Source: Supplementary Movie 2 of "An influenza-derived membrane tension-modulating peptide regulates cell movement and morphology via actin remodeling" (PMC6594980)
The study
The authors test whether short amphipathic peptides added from outside affect cell membrane tension, the actin cytoskeleton, cell movement and cell shape. One is M2[45–62], an 18-residue synthetic peptide from the influenza M2 protein. They use cell lines and cultured neurons.

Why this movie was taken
It is the post-treatment recording of a pair; Supplementary Movie 1 is the recording before the peptide. It shows a growth cone, the growing end of an extending neurite, of a hippocampal neuron from embryonic day 18 rat, cultured on polylysine-coated glass. The neuron expresses mRFP-actin (shown in grey), imaged by fluorescent speckle microscopy: small bright spots mark labelled actin within filaments, so their movement can be followed. The movie was taken 30 min after adding M2[45–62] (2 µM in the text for this experiment). Single panel, one image every 5 s, 50 frames (about 4 min if every frame is one recorded image). No clock or scale bar is visible in the frames supplied.

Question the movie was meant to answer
How does labelled actin behave in the growth cone and its filopodia after the peptide is added, and does this differ from before?

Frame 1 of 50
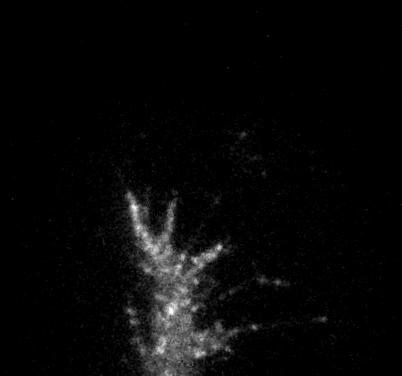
The growth cone steers a neurite by balancing two actin processes. Filaments grow at their barbed ends against the membrane of the leading edge and filopodial tips, while myosin II pulling and the push of polymerization against the membrane drive the network rearward. In Aplysia growth cones, disassembly is spread through the peripheral domain, not confined to its base (PMC3281045). When adhesions clutch that flow to the substrate, less of it is lost as retrograde movement and the membrane advances. mRFP-actin built into filaments leaves speckles that travel with them, so speckle motion reports flow, and speckle appearance and loss report turnover. The corresponding helix of the viral protein inserts into lipid bilayers and alters their order and curvature (PMC5357790), so the peptide could change the tension that filaments push against, or membrane–cortex attachment.

Thirty minutes into treatment, this growth cone still holds assembled actin. Two stout filopodia fork from its front and a third projects from its side, all continuously labelled and so probably containing bundled filaments. Farther back, thinner lateral filopodia carry only scattered speckles, suggesting sparser actin. The neurite shaft holds a dense, mottled mix of speckles, and bright patches there may be actin clusters. No broad actin-rich veil spans the filopodia, though a thin one could be too dim to detect. One frame cannot show flow, nor whether the peptide caused this shape.

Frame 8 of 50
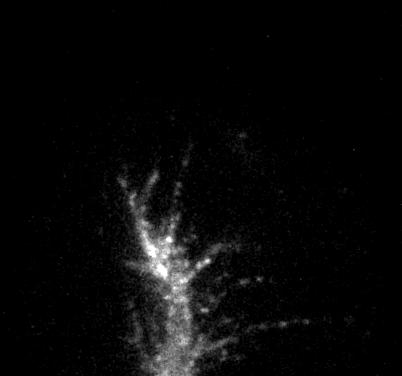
The growth cone keeps polymerizing actin at its front 30 min after the peptide. Over about 35 s the middle filopodium lengthens well beyond its starting tip, first in a quick early push, then with a fainter, beaded distal segment. The left filopodium becomes a clear fork as a second labelled prong separates from the faint actin that lay beside it. Barbed-end assembly at these tips is evidently outpacing rearward loss, and the new distal actin carries only sparse speckles, probably because it holds few filaments.

Retrograde flow is directly visible in the long lateral filopodium. One bright speckle near its end slides toward the neurite at a nearly constant speed, about 2 image pixels per frame, while sparse label persists farther out. A speckle moving steadily within a persisting filopodium reports filaments being transported, not a tip retracting.

Labelled actin also builds up where the front filopodia meet the growth cone, while the actin column behind narrows. Rearward-moving bundles converging there could do both, though local assembly could contribute. The side filopodium splays, then thins without a steady advance, so protrusion is not uniform. Attributing any of this to the peptide needs the pre-treatment movie.

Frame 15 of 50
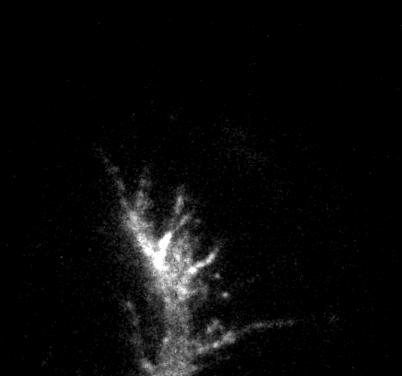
The growth cone now redistributes its protrusion: two filopodia shorten while another advances. The middle filopodium keeps its beaded tip for about 10 s, then loses that distal actin as its base condenses into a bright, stout bundle. That bundle shifts slightly toward the growth cone body late in the interval, consistent with retrograde flow outpacing tip assembly, although disassembly of the sparse distal filaments would also shorten the labelled length. The left filopodium's outer prong lengthens, mostly in the second half, while its inner prong bends inward and becomes diffuse.

The side filopodium extends quickly, kinks, then straightens and shortens around a dense proximal bundle. A kink could reflect compression by rearward pulling against an adhered tip, but adhesion is not labelled.

Faint speckled actin now fills the gap between the middle and side filopodia, alongside a fine new prong, suggesting a small veil-like network. Opposite behaviour in neighbouring filopodia points to local control of assembly, adhesion or pulling, rather than a uniform peptide-driven advance.

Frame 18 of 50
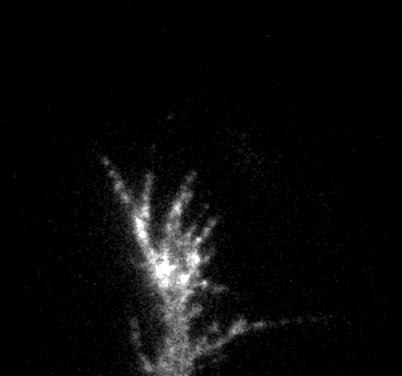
The growth cone renews its front over about 15 s: older bundles are drawn into its base while new protrusions assemble ahead. The stout middle bundle shortens and shifts rearward in successive steps until it merges with a dense actin patch. This progression strengthens the case for retrograde flow, probably driven by myosin II, although disassembly at the bundle's distal end could contribute. Meanwhile the middle filopodium thickens and re-extends, so tip assembly continues despite rearward transport.

The dense side bundle also collapses inward, briefly forming part of a curved band across the base of the veil-like network. In other growth cones, contractile actin arcs form here, but this band may just be bundles converging. Several short prongs emerge from the network, and one becomes a distinct new filopodium.

The left filopodium's outer prong gains little length, while its inner prong sharpens, probably by filament bundling, which weakens the impression that it was dissolving. The peptide has not abolished assembly or rearward transport, but whether it altered their balance remains open.

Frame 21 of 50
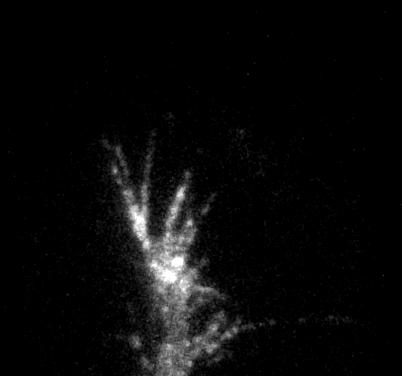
The growth cone keeps adding actin ahead of its left filopodium while its base holds a dense pool in roughly the same place. The inner prong lengthens markedly, mostly midway through these 15 s, as a thin, dim process, and a second outer prong separates beside the first. Their shared stem stays dense, so this probably reflects tip assembly plus splaying of a bundle, rather than new sites of protrusion.

The middle filopodium barely changes length but its actin becomes straighter and more uniform. If rearward flow continues within it, tip assembly must be roughly matching that flow.

The newest filopodium loses its continuous bundle; actin gathers near its base, leaving sparse speckles farther out. Patches at the growth cone base form an irregular band, then reconsolidate without moving far rearward. Incoming filaments may be compacted and disassembled there, although local assembly is possible. Farther back, a thickening on the long lateral filopodium disperses into several strands, perhaps by unbundling.

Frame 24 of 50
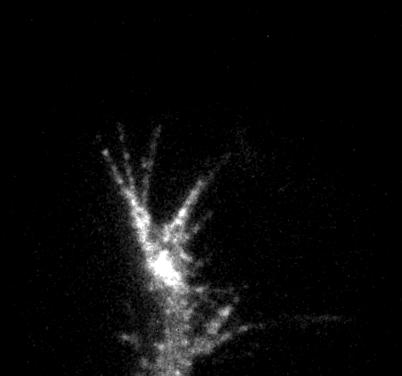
The growth cone keeps protruding at its front while consolidating actin at its base. Over about 15 s the middle filopodium swings steadily away from the left one and lengthens, ending in a faint distal segment. Tip assembly probably now exceeds rearward loss there, shifting the balance from the near-standstill just before. The swing suggests that its shaft is not firmly anchored along its length, though adhesion is unlabelled.

The left filopodium's prongs behave differently: the second outer prong lengthens late, the first shortens slightly, and the inner prong gains length briefly, then slips back. These prongs share a stem, so control probably acts at individual tips.

The separate base patches fuse into one dense cluster without moving far back, while the newest filopodium shortens toward it. Contractile compaction of incoming bundles fits, but local assembly could add actin. Farther back, the dispersed lateral strands gather into a short, stout bundle beside the long filopodium, so their earlier splaying was reversible.

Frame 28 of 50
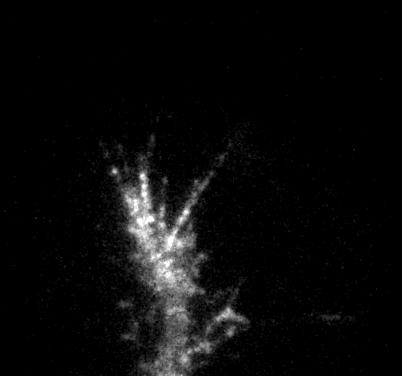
The growth cone loosens its compacted base and starts another protrusion from its front. Over about 20 s the dense actin cluster breaks into separate patches, then a broader speckled network, so the compaction seen earlier was transient. Filament disassembly and relaxed contraction would both do this.

The left filopodium shows retrograde flow most clearly. A bright speckle near the end of its outermost prong slides steadily down the shaft, about 5 image pixels per frame, while faint label remains ahead of it. The prong therefore loses bright actin without losing most of its reach, as expected if sparse tip assembly nearly matches rearward transport. The inner prong's proximal shaft meanwhile becomes a bright, beaded bundle, and the shared stem frays.

Between the left and middle filopodia, a stub appears and lengthens into a thin filopodium, showing that new protrusion sites still form after peptide treatment. The middle filopodium extends early, then nearly stalls as a thin, straight shaft.

Farther back, the stout lateral bundle bends into a hook and puts out a fine prong. The neighbouring long filopodium loses continuous label but keeps a distal streak, perhaps because its proximal filaments were pulled into the bundle or disassembled.

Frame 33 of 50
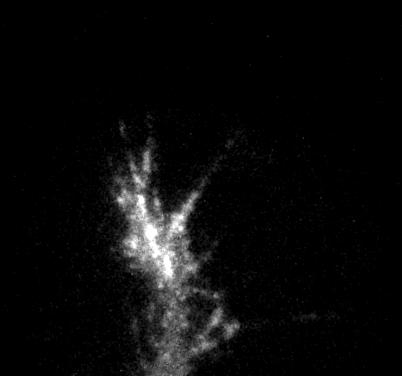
The growth cone draws its left bundle rearward while assembling actin ahead of it. Over about 25 s the bright inner-prong bundle shifts back stepwise and lines up with a streak at the base to form a nearly continuous central column. Several thin prongs meanwhile extend beyond it, clearest midway. Recession behind advancing tips fits retrograde flow plus barbed-end assembly better than simple shortening.

The long lateral filopodium gives independent support: its distal streak moves steadily toward the neurite, and faint label reappears between them, so the earlier loss of label was not loss of the filopodium.

The middle filopodium keeps nearly the same reach, but its proximal bundle separates from the base and thickens as its distal shaft dims. Its lowest part probably broke away and joined the base streak, though local disassembly is possible.

The recent intermediate filopodium shortens, while a new flank filopodium extends within about 10 s and then fades. Protrusion thus remains active but short-lived at individual sites.

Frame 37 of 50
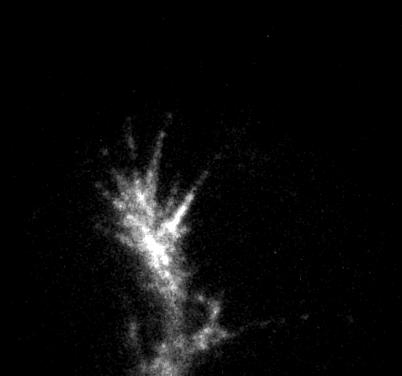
The growth cone keeps hauling its central actin column rearward while building a new front ahead of it. Over about 20 s the column's front edge steps back and its rear end reaches deeper toward the neurite. The rear end then breaks into speckles, as expected if retrograde flow feeds a zone of severing and disassembly. Ahead of it, the left region opens from discrete bundles into a broad speckled network with several short prongs, suggesting fresh assembly or splayed filaments. One longer prong straightens and swings toward the middle filopodium.

The middle filopodium's base bends toward the column, then straightens into a compact, brighter rod. Its distal label drops out mostly midway, so rearward pulling and distal disassembly probably both outweigh tip assembly there.

A spike grows from the left flank within about 15 s and is lost in the next 5 s, another short-lived protrusion. The long lateral filopodium regains a beaded trail to its base, consistent with continued filament renewal, while the hooked bundle beside it closes into an arch.

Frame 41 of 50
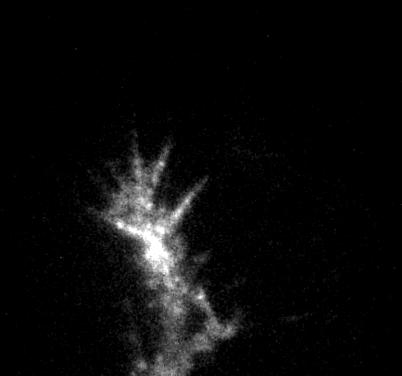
The growth cone gathers loose actin into bundles and draws them into its base. On its left flank, the rear of the speckled network first condenses into a bright patch. Within about 20 s, the patch becomes a narrow bundle running obliquely into the central column. Myosin II could produce this by sweeping splayed filaments together, with crosslinkers holding them, though local assembly could add label. The network ahead persists but dims, as if partly drained.

The middle filopodium's bright base reaches the column, becomes a compact patch, then merges as its shaft dims and shortens modestly. This supports rearward delivery of proximal filaments. The column briefly splits and rejoins without moving far, so incoming actin probably replaces filaments lost there. The two long left prongs fall out of step: the one nearer the middle filopodium loses distal label within 5 s and then holds, while the other fills with label for about 10 s before shortening. Assembly and rearward loss are therefore balanced separately in each.

Farther back, the arch straightens into a strand joined to the neurite, perhaps under tension. The long lateral filopodium loses its beaded trail again, although one distal speckle keeps moving steadily inward, so flow continues there. A small flank protrusion appears.

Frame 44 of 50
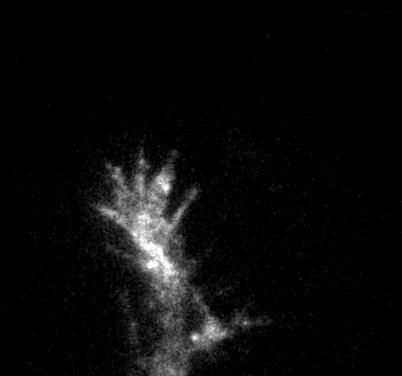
The growth cone lets its front fall back while its compacted base loosens again. Over about 15 s the two long left prongs and the middle filopodium all shorten. The middle filopodium's base separates from the column, bends back toward it, then straightens as a dimmer rod. Rearward pulling and disassembly probably outweigh tip assembly in all three. The column stays dense for about 10 s, then opens into a narrow streak with a separate patch, so compaction is again transient.

Assembly persists elsewhere. The oblique bundle's bright label reaches outward along the flank within 5 s and then holds, so it may be a filopodial bundle rather than just swept-up network. A new prong consolidates beside it, while a thick patch forms late within the prong nearest the middle filopodium, by local assembly or bundle folding.

Farther back, the joined strand dims as a dense patch forms at the lateral filopodium's base. Label spreads outward beyond it, by new growth or refilling of the existing process. The small flank protrusion briefly lengthens, then disappears.

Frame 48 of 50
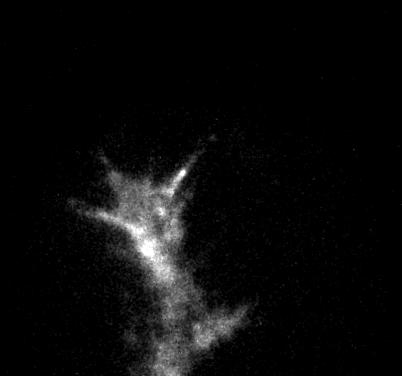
The growth cone concentrates protrusion into a few well-spaced filopodia while a speckled network fills the front between them. Within about 5 s the prong carrying the thick patch sharpens into a straight, bright filopodium, suggesting the patch marked filaments being bundled. Its tip then reaches farther out, ending in a sparse, beaded segment. Over the last 5 s its brightest segment slips slightly back as the tip advances, which fits barbed-end assembly exceeding retrograde flow.

The middle filopodium, by contrast, loses its base and collapses stepwise to a small patch within the network, probably through continued rearward pulling and disassembly. The left prongs dissolve into the network, though a thin spike re-forms there.

The flank bundle lengthens as a filopodium continuous with the column, supporting the filopodial reading. The column re-condenses within 5 s, then dims and shortens from its rear, consistent with disassembly there.

Farther back, the lateral filopodium loses its distal label and its basal patch spreads into a blunt wedge, so that outward growth did not last.

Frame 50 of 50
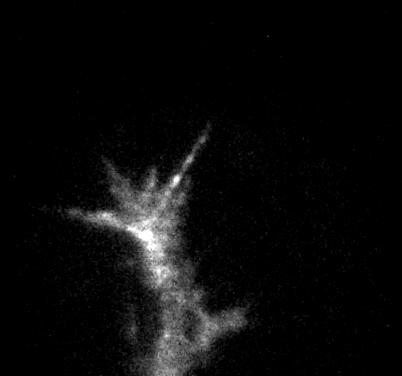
The growth cone ends the recording still treadmilling actin, most clearly in its bright front filopodium. Over 10 s the densest actin segment slips rearward in two similar steps while the tip advances, mainly in the last 5 s, and label fills the sparse shaft between them. Opposite movement of segment and tip is what barbed-end assembly ahead of retrograde flow would produce, and is hard to explain by local disassembly alone. The flank filopodium also fills and lengthens, ending in faint beads well beyond its bright shaft, so two widely separated filopodia extend together.

Between them, the network resolves into ribs, including a new short prong, and converges on the column. Bundling within the network probably contributes. The last compact remnant of the middle filopodium is lost. The column stays densest at its front but fragments toward the rear, consistent with disassembly there. Farther back, the lateral wedge joins the neurite through a forked base.

Thus assembly, rearward transport and turnover all persist about 30 min after M2[45–62]. Whether their rates changed requires measured comparison with the pre-treatment movie.

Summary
The growth cone moves by treadmilling actin: barbed-end assembly extends filopodia while retrograde flow, probably driven partly by myosin II, carries filaments rearward as they are disassembled. Times assume 5 s per frame. Two front filopodia and a side filopodium were present at 0 s; the front lengthened and forked by about 35 s. By 85 s, older bundles had been drawn into a dense base as new prongs formed ahead. The middle filopodium reached farthest forward at about 125 s, and the base loosened near 135 s. From about 135 to 200 s, bundles moved rearward into a central column, while the left front opened into a speckled network. The column loosened again near 215 s. By 245 s the middle filopodium had been lost, and a long front filopodium and a flank filopodium dominated. Reach fluctuated, but the base where bundles converge advanced little, so much of the assembly was apparently offset by rearward transport and turnover.

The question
After M2[45–62], labelled actin still assembles, forms bundles, flows rearward and turns over. Individual speckles show the flow directly. In the long lateral filopodium, one slides toward the neurite at about 2.3 image pixels per frame over frames 1–19. In the outermost left prong, another moves at about 5 pixels per frame over frames 24–28 while faint label stays ahead of it. Bundle transport is clear over frames 12–17, 28–37 and 48–50. Filopodia extend and shorten independently, with new ones appearing at frames 18 and 28.

Supplementary Movie 1, apparently the same growth cone, looks different. Before the peptide its front was broader and, in the second half, a nearly continuous speckled veil with short filopodia. Afterwards it is a narrower fan of long bundles, with a network only late. At matched low relative thresholds the labelled front is about a third smaller after treatment, but this difference shrinks at high thresholds, so it lies mainly in dim, veil-like actin. Display contrast also differs between the movies and could exaggerate it. Rearward motion at the front is present in both and somewhat slower afterwards, about 4 against 5–6 pixels per frame, if magnification is the same. Slower flow could reflect stronger clutching, weaker pulling or slower assembly. One growth cone without a vehicle control cannot attribute either difference to the peptide rather than to time or chance.

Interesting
First, the base tightens and loosens irregularly: it is dense near 80 s, 115 s and 160–210 s, with looser moments near 95, 135, 215 and 235 s. This could be pulsed contraction or bursts of bundle delivery. Total label and sharpness of the shaft do not fluctuate with it, so I am moderately sure of the changes, but see no regular rhythm. Longer recordings with labelled myosin II and low-dose blebbistatin would test the cause.

Second, neighbouring filopodia behave oppositely, and even their flow differs: speckles move about twice as fast in the outer left prong as in the lateral filopodium. Local adhesion or tip assembly could explain this, as could competition for actin. I am confident of the behaviour, not the cause. Labelled paxillin and VASP, or laser ablation of one filopodium, would help.

Third, a lateral bundle bends into a hook, arches, then straightens into a strand joined to the neurite (about 135–200 s). It may buckle under compression and later bear tension. I am fairly sure of the shapes, but not of the forces. Laser cutting the strand and measuring recoil would test for tension.

